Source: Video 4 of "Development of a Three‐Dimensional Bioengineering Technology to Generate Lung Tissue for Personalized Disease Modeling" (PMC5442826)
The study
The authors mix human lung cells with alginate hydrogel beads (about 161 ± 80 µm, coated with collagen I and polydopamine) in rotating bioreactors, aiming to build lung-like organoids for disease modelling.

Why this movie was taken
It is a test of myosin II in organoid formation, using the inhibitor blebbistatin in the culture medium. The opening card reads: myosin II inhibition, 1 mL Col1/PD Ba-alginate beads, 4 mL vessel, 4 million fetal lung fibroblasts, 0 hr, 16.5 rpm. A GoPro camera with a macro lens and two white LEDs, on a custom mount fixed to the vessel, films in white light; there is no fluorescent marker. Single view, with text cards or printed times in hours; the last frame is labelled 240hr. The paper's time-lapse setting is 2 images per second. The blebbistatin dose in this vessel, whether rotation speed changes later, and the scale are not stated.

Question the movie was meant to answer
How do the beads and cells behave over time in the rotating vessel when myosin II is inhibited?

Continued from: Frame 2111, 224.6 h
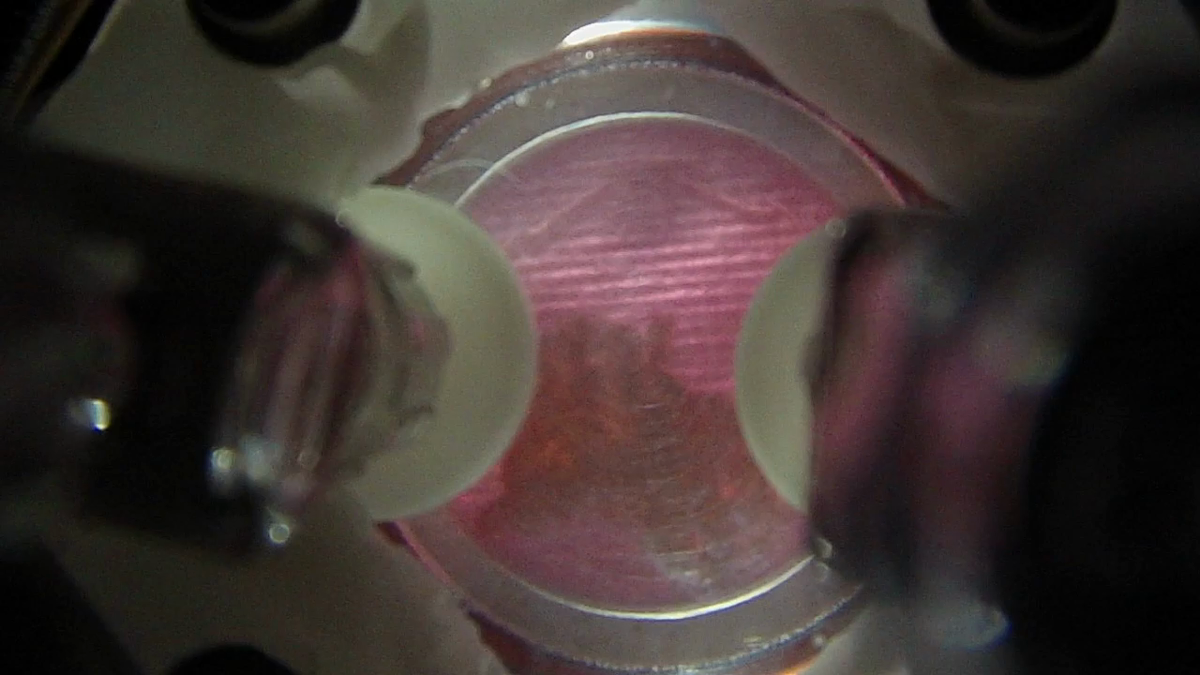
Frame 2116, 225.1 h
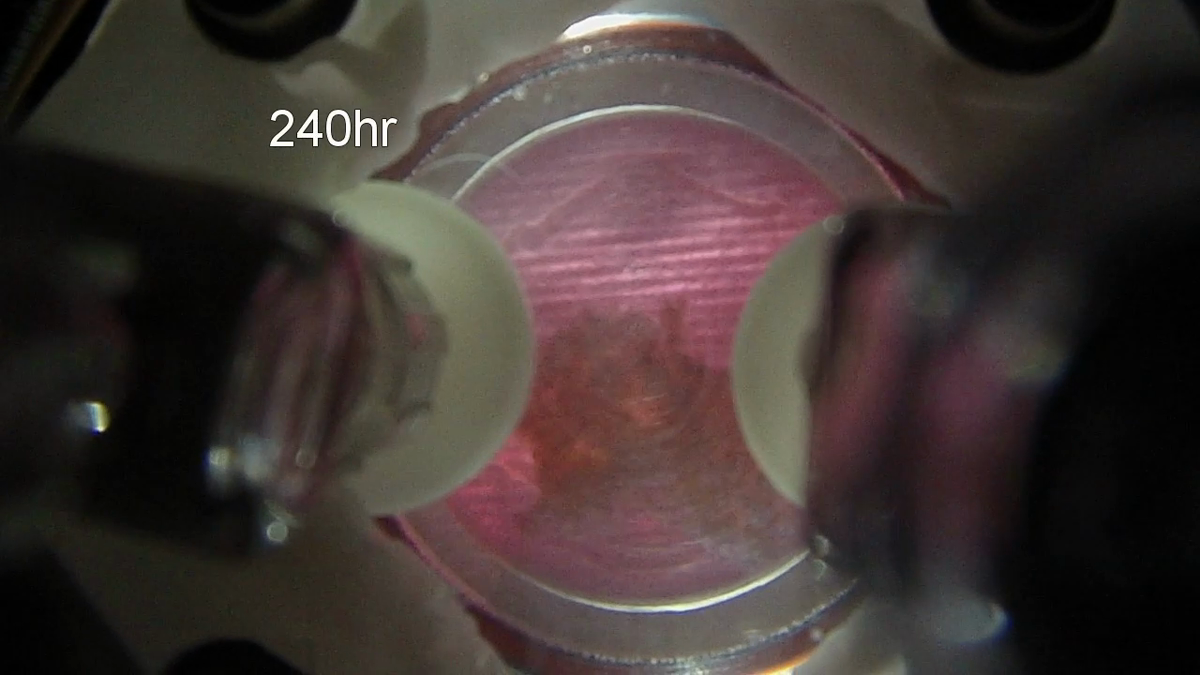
The fibroblasts and beads shift as one gathered body as the clock label, 240 hr, comes up, 168 h after blebbistatin removal. View, lighting and medium match the unlabelled opening, so this is the same recording a moment later. The mass has drawn away from one side and from part of the lower rim, while its upper edge stays at nearly the same height and remains ragged. A fainter fringe still trails toward the lower rim on the other side.

A change this quick is far too fast for fibroblast contraction. It is what a loose-lying body does as the vessel turns and gravity begins to roll it. Most of the material moves together, which supports a linked tissue, but the LEDs hide its sides and a bed of unlinked beads can also slide together.

The medium's tint barely changes, as expected over so short a time. Recovery after washout remains plausible on other grounds, but nothing here shows myosin II pulling, and without a vessel kept in blebbistatin, longer culture alone is not excluded.

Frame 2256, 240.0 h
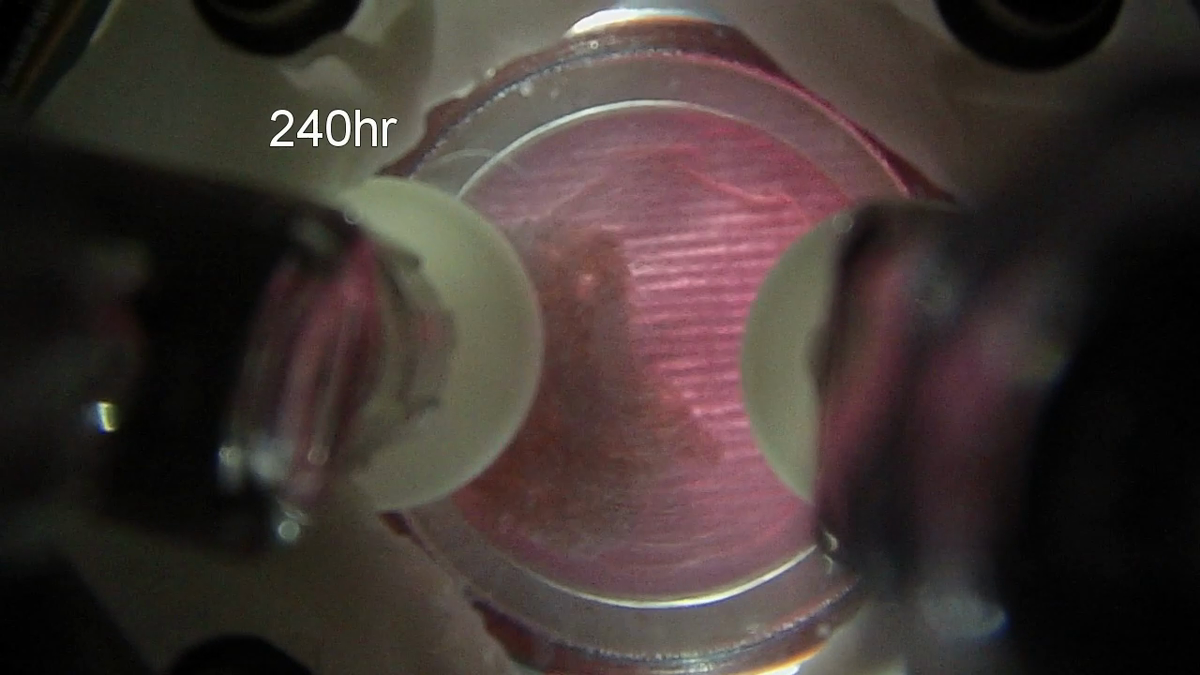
The fibroblast–bead mass now rolls freely as one body, where at 144–152 hr it was held still. With the clock fixed at 240 hr, it rides from the lower vessel up one side to the top, crosses to the other side and falls back, repeating this circuit about once per turn for more than three turns. Clear medium surrounds it and no second mass appears, so it is no longer anchored to the vessel face.

The circuit alone does not prove that the beads are linked. In the authors' companion 4 rpm vessel, with no inhibitor named and one-tenth as many fibroblasts, a bead bed only 0.7 h old also circles as one patch. The better evidence is form: this mass keeps lobes, hanging tongues and steep, ragged sides as it travels, which a loose heap would probably lose. Fibroblasts on collagen, perhaps helped by new matrix, probably hold it together. Its outline still changes from blocky to elongated to lobed, as expected of an irregular, somewhat flexible body turning.

Cohesion needs little myosin II pull. A free, gathered body after washout, against a static, spread one under blebbistatin, fits restored contractility pulling the tissue off the wall, but handling, a medium exchange and longer culture remain alternatives.

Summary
Fetal lung fibroblasts can build tissue by gripping collagen-coated beads through integrins, bridging them with actin-rich protrusions, then pulling with myosin II. Blebbistatin blocks mainly the last step, though it can weaken adhesions too. Times below are from the printed clock.

At 0 hr the beads and cells were a dispersed haze; rotation then dropped from 16.5 to 4 rpm. At 20 hr they were a loose, settled bed that flow and gravity swept round once per turn. At 20.5 hr some clusters held still while others circulated; by 21.2 hr all visible material was held in place. That mottled body kept its pattern to 30.9 hr without visibly tightening. By 48 hr one broad, ragged mass was present, also static as the vessel turned.

A card reports blebbistatin removal at 72 hr. At 144–152 hr a more distinct, lobed body lay across the vessel, still held in place and not clearly smaller. At 240 hr one dominant mass rolled freely round the vessel. Restored myosin II pull may have contributed, but no tightening was filmed.

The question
The movie answers this partly. Under myosin II inhibition, the beads circulated loosely at 20 hr, were arrested in place by 21.2 hr (20.5 and 21.2 hr frames), stayed so through 30.9 hr, and formed a ragged mass by 48 hr. Holding and gathering were therefore not abolished, but no compact tissue was seen. After washout, a distinct body was present by 144 hr, and the 240 hr frames show a probably cohesive mass free of the wall.

This order fits myosin II being needed for compaction more than for adhesion. It does not prove it: no matched untreated or continuously inhibited vessel is available, rotation speed changed, dose is unstated, and 48–144 hr, including washout, was not filmed. The authors' companion 4 rpm vessel, with no inhibitor named, holds ten times fewer fibroblasts and ends at 13 hr; its bed was still circling freely then.

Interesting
1. Circulating clusters stopped between 20.5 and 21.2 hr, with the drug present, and stayed fixed through many turns. Fibroblast adhesion or polydopamine may have anchored them to each other or to the vessel face. I am confident of the arrest, unsure of its cause. Test it with a cell-free bead vessel, a non-stick vessel face and an integrin β1-blocking antibody.

2. The mass was held still at 144–152 hr but rolled freely at 240 hr, keeping ragged lobes. Renewed contraction may have pulled it off the wall, or handling freed it. I am confident of the release, moderately sure of cohesion, unsure of contraction. Test it by filming continuously through washout, with renewed or photostable blebbistatin in a parallel vessel, phospho-myosin staining and stiffness measurements.

3. The medium shifted steadily as phenol red would on acidification from 20 to 30.9 hr, while nearby fittings kept their hue, then swung back by 48 hr, probably after a medium exchange; the shift and reversal recurred between 144 and 240 hr. This suggests fibroblasts living and metabolising in the drug. My confidence is moderate, because phenol red is assumed and CO2 could drift. Test it with pH and lactate measurements, viability staining and a cell-free bead vessel.

